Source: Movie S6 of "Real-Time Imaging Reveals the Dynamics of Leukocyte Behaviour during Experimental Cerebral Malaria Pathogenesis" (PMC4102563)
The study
The authors image leukocytes in brain surface (pial) vessels of living, anaesthetised mice infected with Plasmodium berghei ANKA, using two-photon microscopy through an open cranial window.

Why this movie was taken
It is one of a set using injected antibodies to type the GFP+ cells. The mouse is an infected MacGreen mouse with neurological signs (day 7). GFP (green) marks myeloid cells: in blood mainly monocytes and granulocytes, in brain tissue also perivascular myeloid cells. Alexa647 anti-Ly6G (shown red), which selectively labels neutrophils, was injected i.v. one hour before recording. Blue is probably second harmonic signal from matrix fibres, as in the companion movies. White lines outline the vessel. Single x-y plane. The clock runs 0 to 5.9 s over about 60 frames, but the methods state 1 frame per second, so true timing is uncertain. The printed bar reads 100 µm; the matching figure and stated field size suggest about 58 µm.

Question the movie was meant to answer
Do the GFP+ cells in the vessel carry the Ly6G label, and how do they behave?

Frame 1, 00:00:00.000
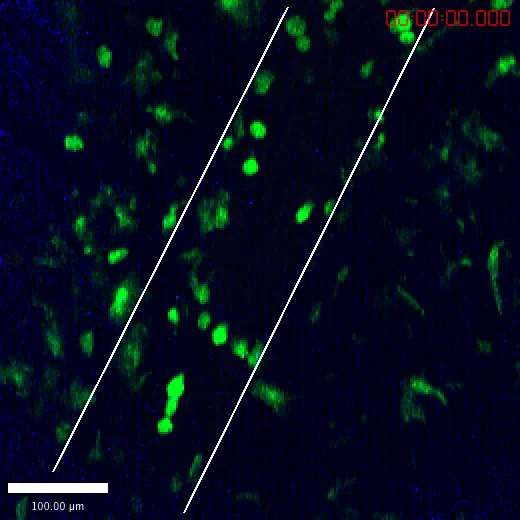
This is a vessel on the brain surface, probably a venule, where blood leukocytes meet the endothelium. Normally, flow carries most of them past, while resident macrophages survey the surrounding tissue. In experimental cerebral malaria, inflamed endothelium is known to display more adhesion molecules such as ICAM-1 and VCAM-1, which capture leukocytes. The injected anti-Ly6G tests whether the captured myeloid cells are neutrophils; GFP+ cells without it would more likely be monocytes.

The vessel already holds many GFP+ leukocytes, some single, others in a short row or a bright cluster. Most are compact and rounded, about 9–10 µm across if the bar is really 58 µm, a sensible leukocyte size. Their unsmeared outlines suggest that they are held or moving slowly, but one frame cannot show arrest. Some lie between the outlined edges, probably on the vessel wall above or below the lumen.

Outside, dimmer elongated or branched GFP+ cells are probably perivascular or meningeal macrophages; the rounder ones could be emigrated leukocytes or cells in other vessels.

No GFP+ cell shows clear Ly6G label, which favours monocytes in the vessel. However, no labelled neutrophil is visible here as a positive control, and intravenous antibody may not reach cells outside vessels.

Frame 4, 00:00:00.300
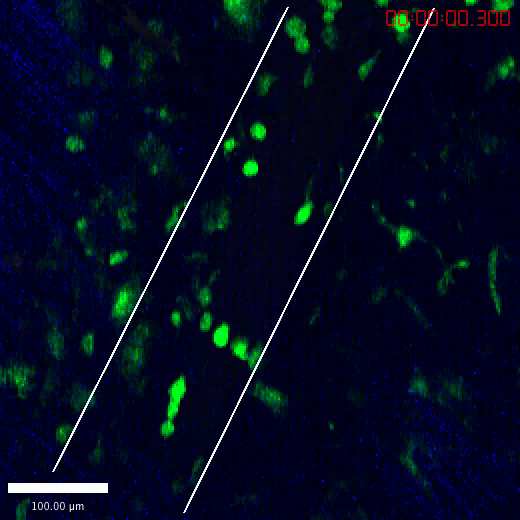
The vessel's GFP+ leukocytes are holding against the wall rather than travelling with the blood. The row of cells keeps its order and spacing, the bright cluster stays together, and nearly all share a displacement of about 1–2 µm with cells outside, so the tissue probably moved. This supports the earlier suspicion of adhesion: free flow and fast rolling are excluded, but slow rolling or crawling is not, especially if only 0.3 s passed. Firm hold would probably rest on activated leukocyte integrins binding endothelial ICAM-1 or VCAM-1.

Two adherent cells now show thin extensions pointing the same way along the vessel. These could be trailing tails or membrane tethers drawn out by shear, but the focal plane has shifted too: a branched GFP+ cell, probably a resident macrophage, appears beside the vessel while neighbours fade, too fast for migration.

The held cells still lack clear Ly6G label, favouring monocytes. A faint streak in that channel outside the vessel is not cell-shaped, so it is no positive control.

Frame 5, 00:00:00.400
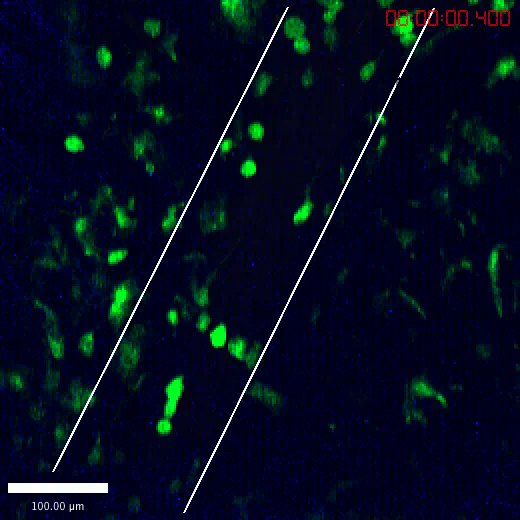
The vessel's GFP+ leukocytes keep their hold. The row, the upper pair and the bright cluster preserve their arrangement, and most shift only about 1–2 µm, as do most cells just outside the vessel, so the brain surface probably moved with pulse or breathing. Slow crawling would be lost in this motion.

The two adherent cells on the far-wall side keep their thin extensions, but both look fainter. A membrane tether could be thinning, but the focal plane has moved again: the branched macrophage-like cell beside the vessel loses most of its signal, collagen signal weakens, and process-bearing cells sharpen on the other side.

The dim cell beside the row now continues its short process as a hair-thin strand, reaching roughly 30 µm along the vessel. Tethers on neutrophils rolling in flow chambers are 2–30 µm long (PMC4928115), so a shear-drawn tether is possible, but so are a fine macrophage process or the trace of something passing; one frame cannot decide.

No GFP+ cell shows Ly6G label, still favouring monocytes. The faint streak in that channel weakens, leaving no labelled neutrophil as a positive control.

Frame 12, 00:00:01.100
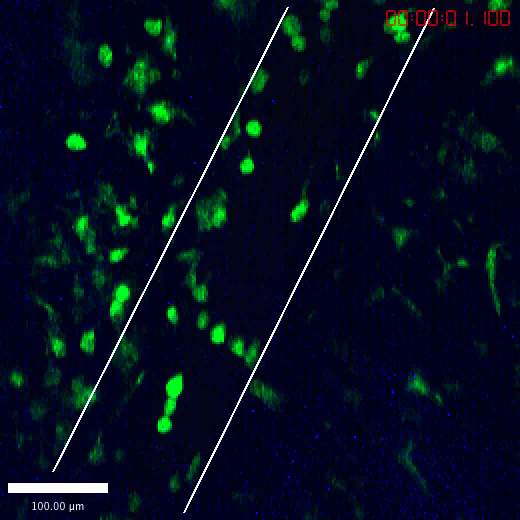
The vessel's GFP+ leukocytes still hold against the wall, with none clearly detaching or being newly captured. The row keeps its order, and the bright cluster resolves into about three touching cells, so adherent cells are sitting side by side rather than fusing or dividing. Cells in the vessel drift by about 2 µm while some tissue cells move slightly the other way, so the brain surface is probably deforming, and slow crawling remains hidden.

Within the outlines, a broad, textured GFP+ cell about 17 µm across brightens, fades and brightens again. Branched tissue cells also come and go, which fits breathing or pulse moving cells through focus, not changing GFP expression. The broad cell could be a perivascular macrophage, a flattened monocyte or overlapping cells.

Thin extensions again show on a few held cells, pointing the same way along the vessel. Their return argues against the tether loss considered earlier; shear may be shaping persistent tails.

Still no Ly6G label appears, and no positive control.

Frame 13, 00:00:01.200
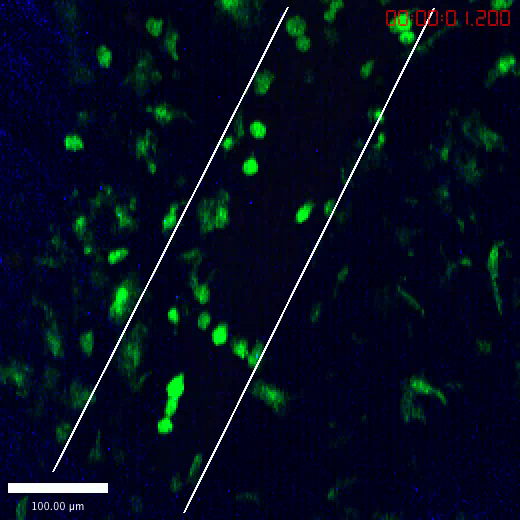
The vessel's GFP+ leukocytes give no new information at this moment: the image is the first one again, down to its noise, so the recording has started over. The 2–3 µm step of the upper cells, the smaller step of the row and the opposite step of a rounded tissue cell since the last note belong to the join between the last and first images. They are not tissue strain, crawling or new capture.

The cells therefore have been followed for twelve images only, 1.1 s by the clock or about 11 s at 1 frame per second. Over that span the upper pair stayed 22 µm apart within less than 1 µm, and two neighbouring row cells stayed about 12 µm apart within 2 µm. Spacing cancels shared tissue motion, so it is a better sign of holding than position alone. Patrolling monocytes in venules crawl at about 9–19 µm a minute (PMC5742122), which is 2–3 µm in 11 s; at the slower frame rate the upper pair either rests or moves in step.

Ly6G label is still absent.

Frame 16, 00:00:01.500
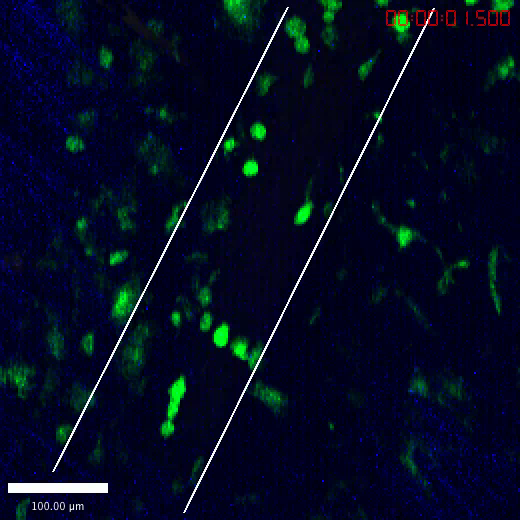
The vessel's GFP+ leukocytes are shown again as they were from 0.1 to 0.3 s, because these images are repeats. The branched macrophage-like cell, the thin extensions and the streak in the Ly6G channel return for that reason alone, so their return says nothing about tissue rhythm or about how long the extensions last.

What these images do show is the extensions at their clearest. The adherent cell near the far wall carries one roughly 14–18 µm long, and a cell higher up carries one pointing the same way along the vessel. Shear could align tails or tethers like this, but flow direction is not visible.

The Ly6G channel also carries a faint, even haze through the lumen, several times stronger than in the tissue. It probably comes partly from antibody still circulating in plasma, which would mean the antibody reached these cells; a weak haze in the GFP channel leaves autofluorescence possible. No GFP+ cell stands out from the haze as labelled.

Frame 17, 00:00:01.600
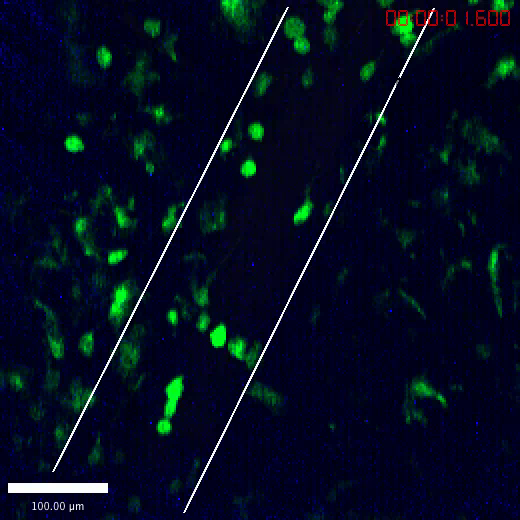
The dim cell beside the row is again shown with its hair-thin strand, but this image is the one from 0.4 s replayed. The strand has been recorded only once, in line with the cell's short process and about 30 µm long in all. In the images just before and after it, only the short process is visible.

That brief appearance leaves three readings open: a membrane tether drawn out by shear, a fine process of a macrophage or spread monocyte that passes through focus, or the trace of something carried past. Neutrophil tethers are only about 0.1–0.2 µm thick and short-lived (PMC8230032), so they are easily missed in a single plane.

The fading of the branched macrophage-like cell and of collagen signal, and the sharpening of cells across the vessel, are likewise the earlier change of depth seen again. The adherent cells near the far wall and higher up both keep fainter extensions. No GFP+ cell shows Ly6G label.

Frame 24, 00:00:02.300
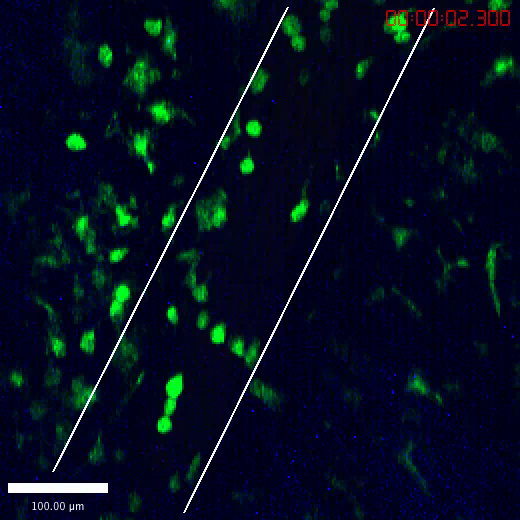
The vessel's GFP+ leukocytes are replayed through the stretch from 0.5 to 1.1 s, so the hold has not grown longer and a 23 s hold cannot be claimed.

The useful point in these images is what is missing: no GFP+ cell rolls, streams past, arrives or leaves within the outlines. In companion recordings of infected brain vessels, several GFP+ cells appear in one image and are gone in the next, as expected for rolling or flowing cells. Here every bright vessel cell is present throughout, so this vessel is occupied by held cells with no visible traffic of others. Slow or blocked flow could explain that, as could a short sample, because the plasma's movement is not seen.

The broad, textured cell brightens and fades while tissue cells do the same, and the blurred pair outside the vessel separates into two, as before; both fit changing focus rather than changing expression, division or fusion. No Ly6G label appears.

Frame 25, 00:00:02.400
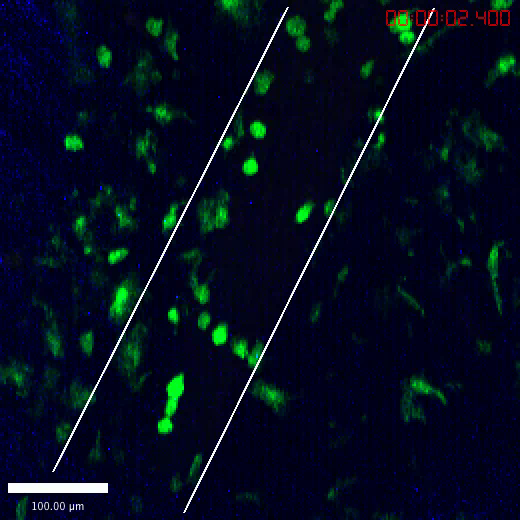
The vessel's GFP+ leukocytes return to their starting positions because the first image is shown for a third time. The shift of the upper cells, the smaller shift of the row and the loss of the extension near the far wall are the same jump from last image to first. They reveal no repeated brain movement and cannot rule tether breakage or capture in or out.

The image does allow the Ly6G test to be read closely. Signal in that channel over the vessel's GFP+ cells is about the same as in the haze around them, without the rim or bright patches expected of surface label. In a companion brain recording with injected anti-Ly6C, many held GFP+ cells carry bright patches, so injected antibody can label such cells in these vessels. The missing Ly6G therefore favours monocytes over neutrophils, although the two recordings are separate experiments.

The dim cell beside the row shows a crooked process and a shorter second one, which suits a branched or spread cell.

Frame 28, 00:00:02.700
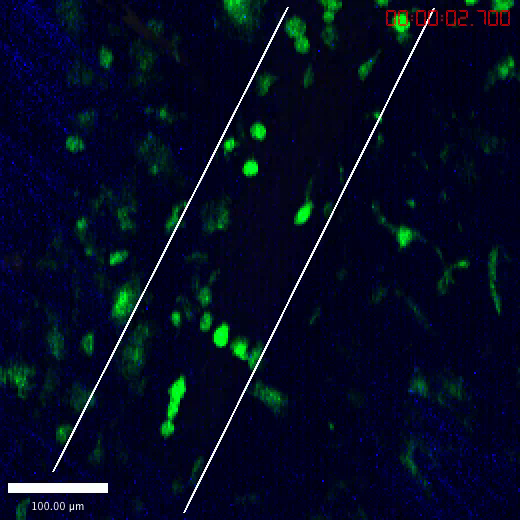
The branched macrophage-like cell beside the vessel sharpens again because the images from 0.1 to 0.3 s are replayed. The 12-frame spacing is the length of the repeated sequence, so it gives no breathing or heart rate.

Within the original sequence this cell came into focus unevenly, strongly at 0.3, 0.5 and 0.8 s and less strongly at 1.1 s, and it was faint in between. Its processes kept the same general layout each time. A settled macrophage carried through focus by an irregularly sampled brain movement explains that better than processes growing and shrinking within one image. Breathing or pulse remains the probable cause, but at an uncertain frame rate the rhythm cannot be read.

The vessel's GFP+ leukocytes keep their order, and two of them show thin extensions pointing the same way. The Ly6G-channel streak lies outside the vessel at one place and is not cell-shaped, so it is no labelled neutrophil. No GFP+ cell shows Ly6G label.

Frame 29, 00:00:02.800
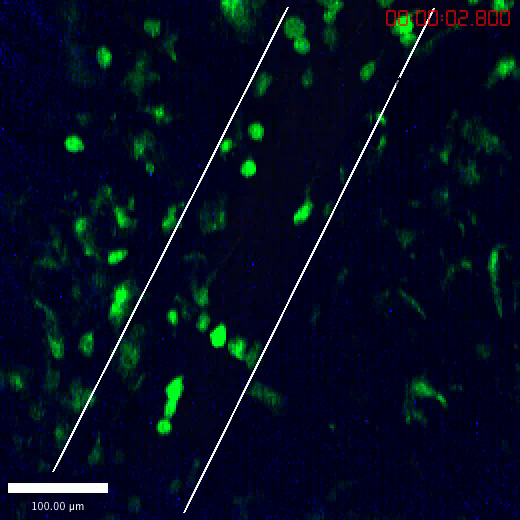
The cells around the vessel look exactly as at 0.4 s because that image is replayed. The matching shape of the cell with the tapering process, and the matching course of the strand on the dim cell, therefore cannot show that either structure is stable.

Their identity has to rest on form and place. The cell with the tapering process lies outside the vessel and is elongated, which suits a perivascular or meningeal macrophage. The dim cell sits within the outlines, against the row, and sends out both a crooked process and a straighter one that the strand continues. A branched macrophage on the vessel wall, a spread monocyte or two overlapping cells would all fit, and the strand itself could still be a tether.

The vessel's rounded leukocytes stand in the same order, with fainter extensions on the cell near the far wall and the one higher up. No GFP+ cell shows Ly6G label.

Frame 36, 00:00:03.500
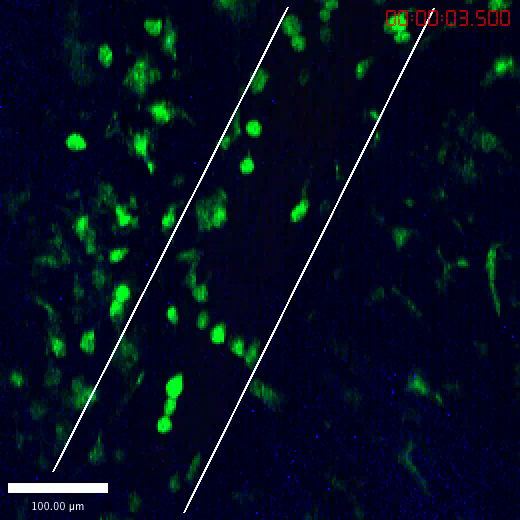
The vessel's GFP+ leukocytes are replayed through the images from 0.5 to 1.1 s, so their hold has not passed 30 s at either frame rate. In pial vessels of mice with this infection, adherence has been defined as staying static for 30 seconds (PMC3118350), and this recording is too short to apply that test. What it supports is that rounded GFP+ cells keep their places on or near the vessel wall for at least 1.1 s, or about 11 s if the frames are 1 s apart.

That still separates them from flowing or fast rolling cells, which would move many cell widths in that time. It does not separate firm arrest from slow crawling in step.

The cluster resolves into about three touching cells and the paired tissue cells separate, as in the first pass. The dim cell beside the row is shown with its crooked process. No GFP+ cell shows clear Ly6G label.

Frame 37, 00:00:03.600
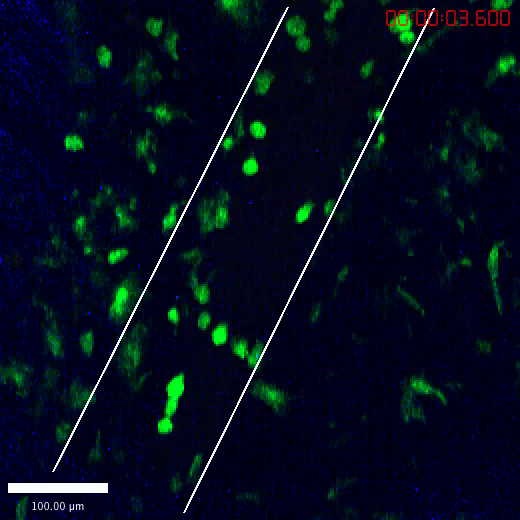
Nothing in the vessel has moved on since the first image, because that image is shown again. Comparing it with its earlier copies is no test for crawling, since the cells are literally the same picture, and the small GFP+ profiles along the far wall have not come back a third time.

A fairer test compares the first and last images of the sequence. The upper cells are then displaced by roughly 2–3 µm and the row by about 1 µm, but the distance between the upper pair and the row changes by less than 1 µm. The tissue and the held cells therefore mostly moved together. A monocyte crawling at 10 µm a minute would add about 2 µm in 11 s, but only 0.2 µm by the clock.

The profiles along the far wall are best read as cells already there at a slightly different depth. The adherent cell near that wall lacks its extension at this depth. No GFP+ cell shows clear Ly6G label.

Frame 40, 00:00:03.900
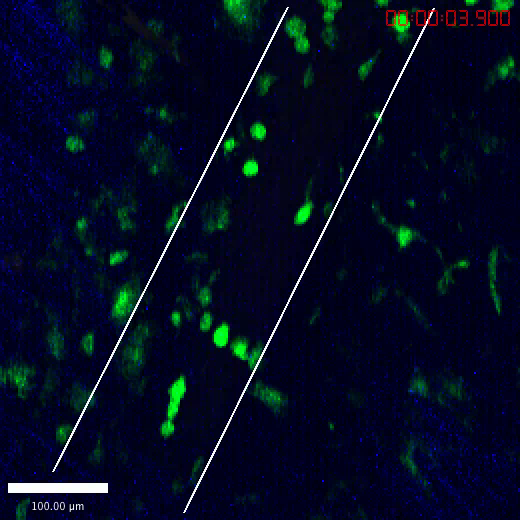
The vessel's GFP+ leukocytes are shown again as at 0.1 to 0.3 s, so their order and attachment gain no further support. The Ly6G test still matters for these cells because GFP alone cannot separate them: reporters driven by the same Csf1r promoter are also active in neutrophils, which can be picked out by injected anti-Ly6G (PMC5834790). A held neutrophil should therefore be both GFP+ and Ly6G-labelled, and none is seen.

The adherent cell near the far wall is briefly drawn out, then more compact with its thin extension, in successive images of the original sequence. Active stretching, tissue moving during the scan or a change of depth could each do this. The cell higher up shows an extension pointing the same way, which favours a shared influence such as shear, though flow is not visible.

The branched macrophage-like cell sharpens as collagen signal strengthens, so the plane has probably reached a different meningeal layer. No labelled neutrophil is present as a positive control.

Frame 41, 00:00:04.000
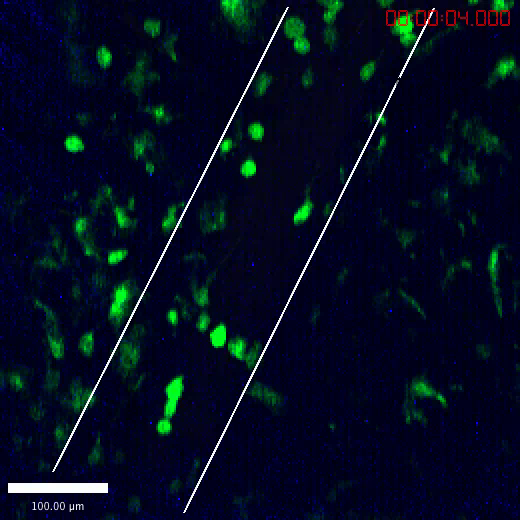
The held leukocytes do not plug this vessel. The outlines are about 75 µm apart if the bar is 58 µm, while single held cells measure about 8–11 µm, and the row leaves a wide gap on its macrophage-side flank in this plane. Any harm from these few cells would more likely come through activating or injuring the endothelium, which this movie cannot show.

The image itself is the one from 0.4 s replayed, so the strand on the dim cell has not returned for a third time, and its unchanged course does not favour a fixed process over a slack tether. The branched cell's fading and the tapering process across the vessel are also unchanged.

Vessel size may matter for the wider disease. In infected mice, leukocyte adherence in pial vessels increased with venular diameter (PMC3118350), so a wide venule holding several leukocytes would not be surprising. No GFP+ cell shows Ly6G label.

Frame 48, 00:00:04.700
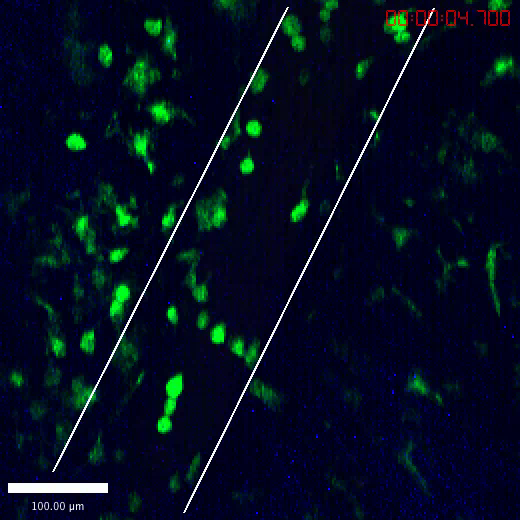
The touching cells in the vessel are sitting side by side: at the end of this replayed stretch, the same as 0.5 to 1.1 s, the bright cluster resolves into about three cells and the paired tissue cells separate. Contacts are therefore documented for one pass of twelve images, not for four cycles.

The broad, textured cell changes about threefold in brightness within that pass, while rounded leukocytes nearby look steady. Part of that contrast may be recording, because the leukocytes are bright enough to saturate, which hides moderate dimming. The broad cell is still wider and patchier than its neighbours, so a flattened perivascular macrophage, a spread monocyte or overlapping cells remain the candidates. Its GFP cannot rise and fall this fast, so changing depth explains the brightness.

The upper cells and the row drift by about 1–3 µm with the tissue, and nothing shows the vessel narrowing. No GFP+ cell shows Ly6G label.

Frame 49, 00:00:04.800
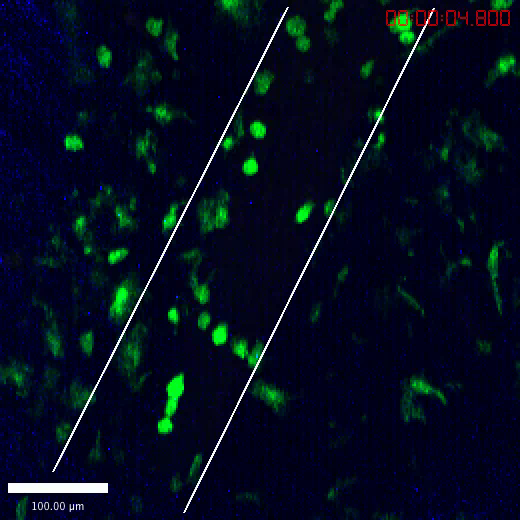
Along the far wall, small GFP+ profiles lie parallel to the vessel. They could be perivascular macrophages, or leukocytes lodged in or beneath the wall. The image is the first one again, so they have not sharpened afresh and no cell has arrived; their position and alignment are the only evidence.

The Ly6G result means different things on the two sides of this wall. Antibody given into the blood should reach cells in the lumen, so unlabelled rounded cells there are more likely monocytes. Cells in or outside the wall may be sheltered unless the barrier leaks, so their lack of label does not type them. Vascular leakage is reported in pial vessels in this infection (PMC3118350), but nothing here shows how much reached the tissue.

The adherent cell near the far wall shows no clear extension at this depth. No GFP+ cell shows clear Ly6G label.

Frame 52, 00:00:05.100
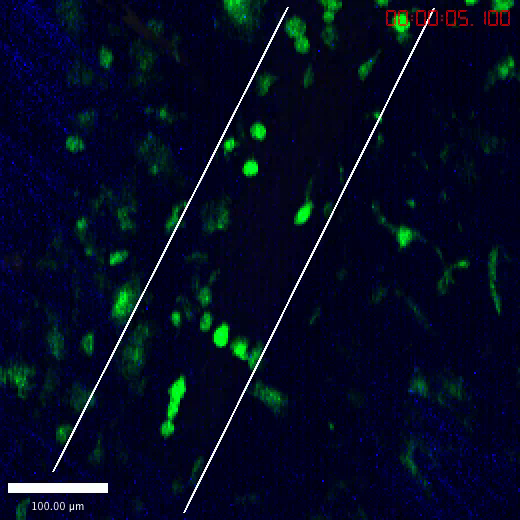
The vessel's GFP+ leukocytes have not been followed for 48 frames since 0.3 s; these are the images from 0.1 to 0.3 s again, so the row's preserved order here is no test of crawling.

The haze in the Ly6G channel helps to place the cells instead. It is strongest in the middle and far-wall side of the vessel and falls away over roughly the 10 µm nearest the macrophage-side outline. If the haze is plasma, that margin is probably wall or perivascular space in this plane, so GFP+ cells hugging that outline may not be in the blood. Most of the row, the bright cluster and the cell near the far wall lie within the hazy region, which supports calling them luminal.

The branched macrophage-like cell sharpens as collagen signal strengthens, and the far-wall cell looks drawn out and then compact, as in the first pass. The Ly6G-channel streak is outside the vessel, and no GFP+ cell shows label.

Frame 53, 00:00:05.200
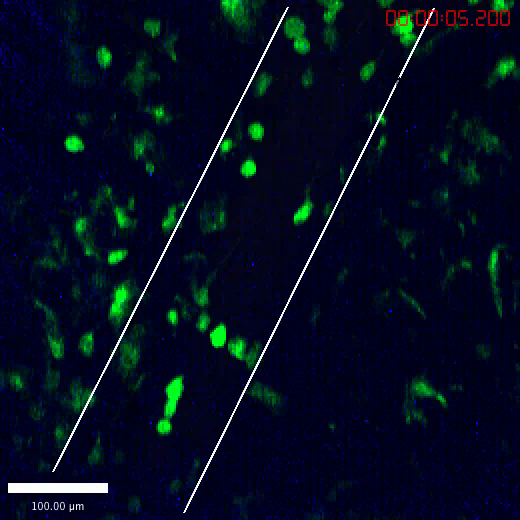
No adherent cell is seen crossing the vessel wall, and this image, a replay of 0.4 s, could not show it anyway. In other tissues transmigration usually takes minutes, while the recording contains at most about 11 s of distinct images, so it cannot tell whether these cells would emigrate. Rounded GFP+ cells outside the vessel could be earlier emigrants, resident macrophages or cells in other vessels.

The dim cell beside the row keeps its hair-thin strand, recorded in this one image of the sequence, which favours neither a settled process nor a free tether. The adherent cell near the far wall and the one higher up keep fainter extensions. The branched macrophage-like cell is dim and collagen signal weak at this depth, while cells on both sides of the vessel are sharper.

No GFP+ cell shows clear Ly6G label, so monocytes remain the likelier identity in the lumen, though without a labelled neutrophil in this vessel.

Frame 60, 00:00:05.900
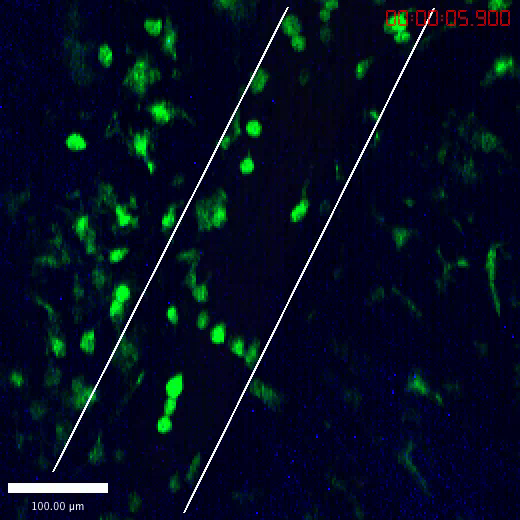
The vessel's GFP+ leukocytes end as they were at 1.1 s, because these images repeat 0.5 to 1.1 s. The hold shown is therefore 1.1 s by the clock or about 11 s at 1 frame per second, not a minute. Within that span no cell is captured, released or seen rolling past, the row and cluster keep their order, and cells shift by only about 1–3 µm, mostly with the tissue. This fits adhesion, probably by integrins, but is too short to prove firm arrest.

The broad cell's brightness, the resolved tissue pair and the dim cell's crooked process follow changing depth as before.

No GFP+ cell has shown Ly6G label above the haze in the lumen, so monocytes are the best answer for the held cells. The same antibody labels GFP+ leukocytes in a companion recording of skin vessels, so it can work after injection, but no labelled neutrophil confirms it in this mouse, and cells outside the vessel remain untyped.

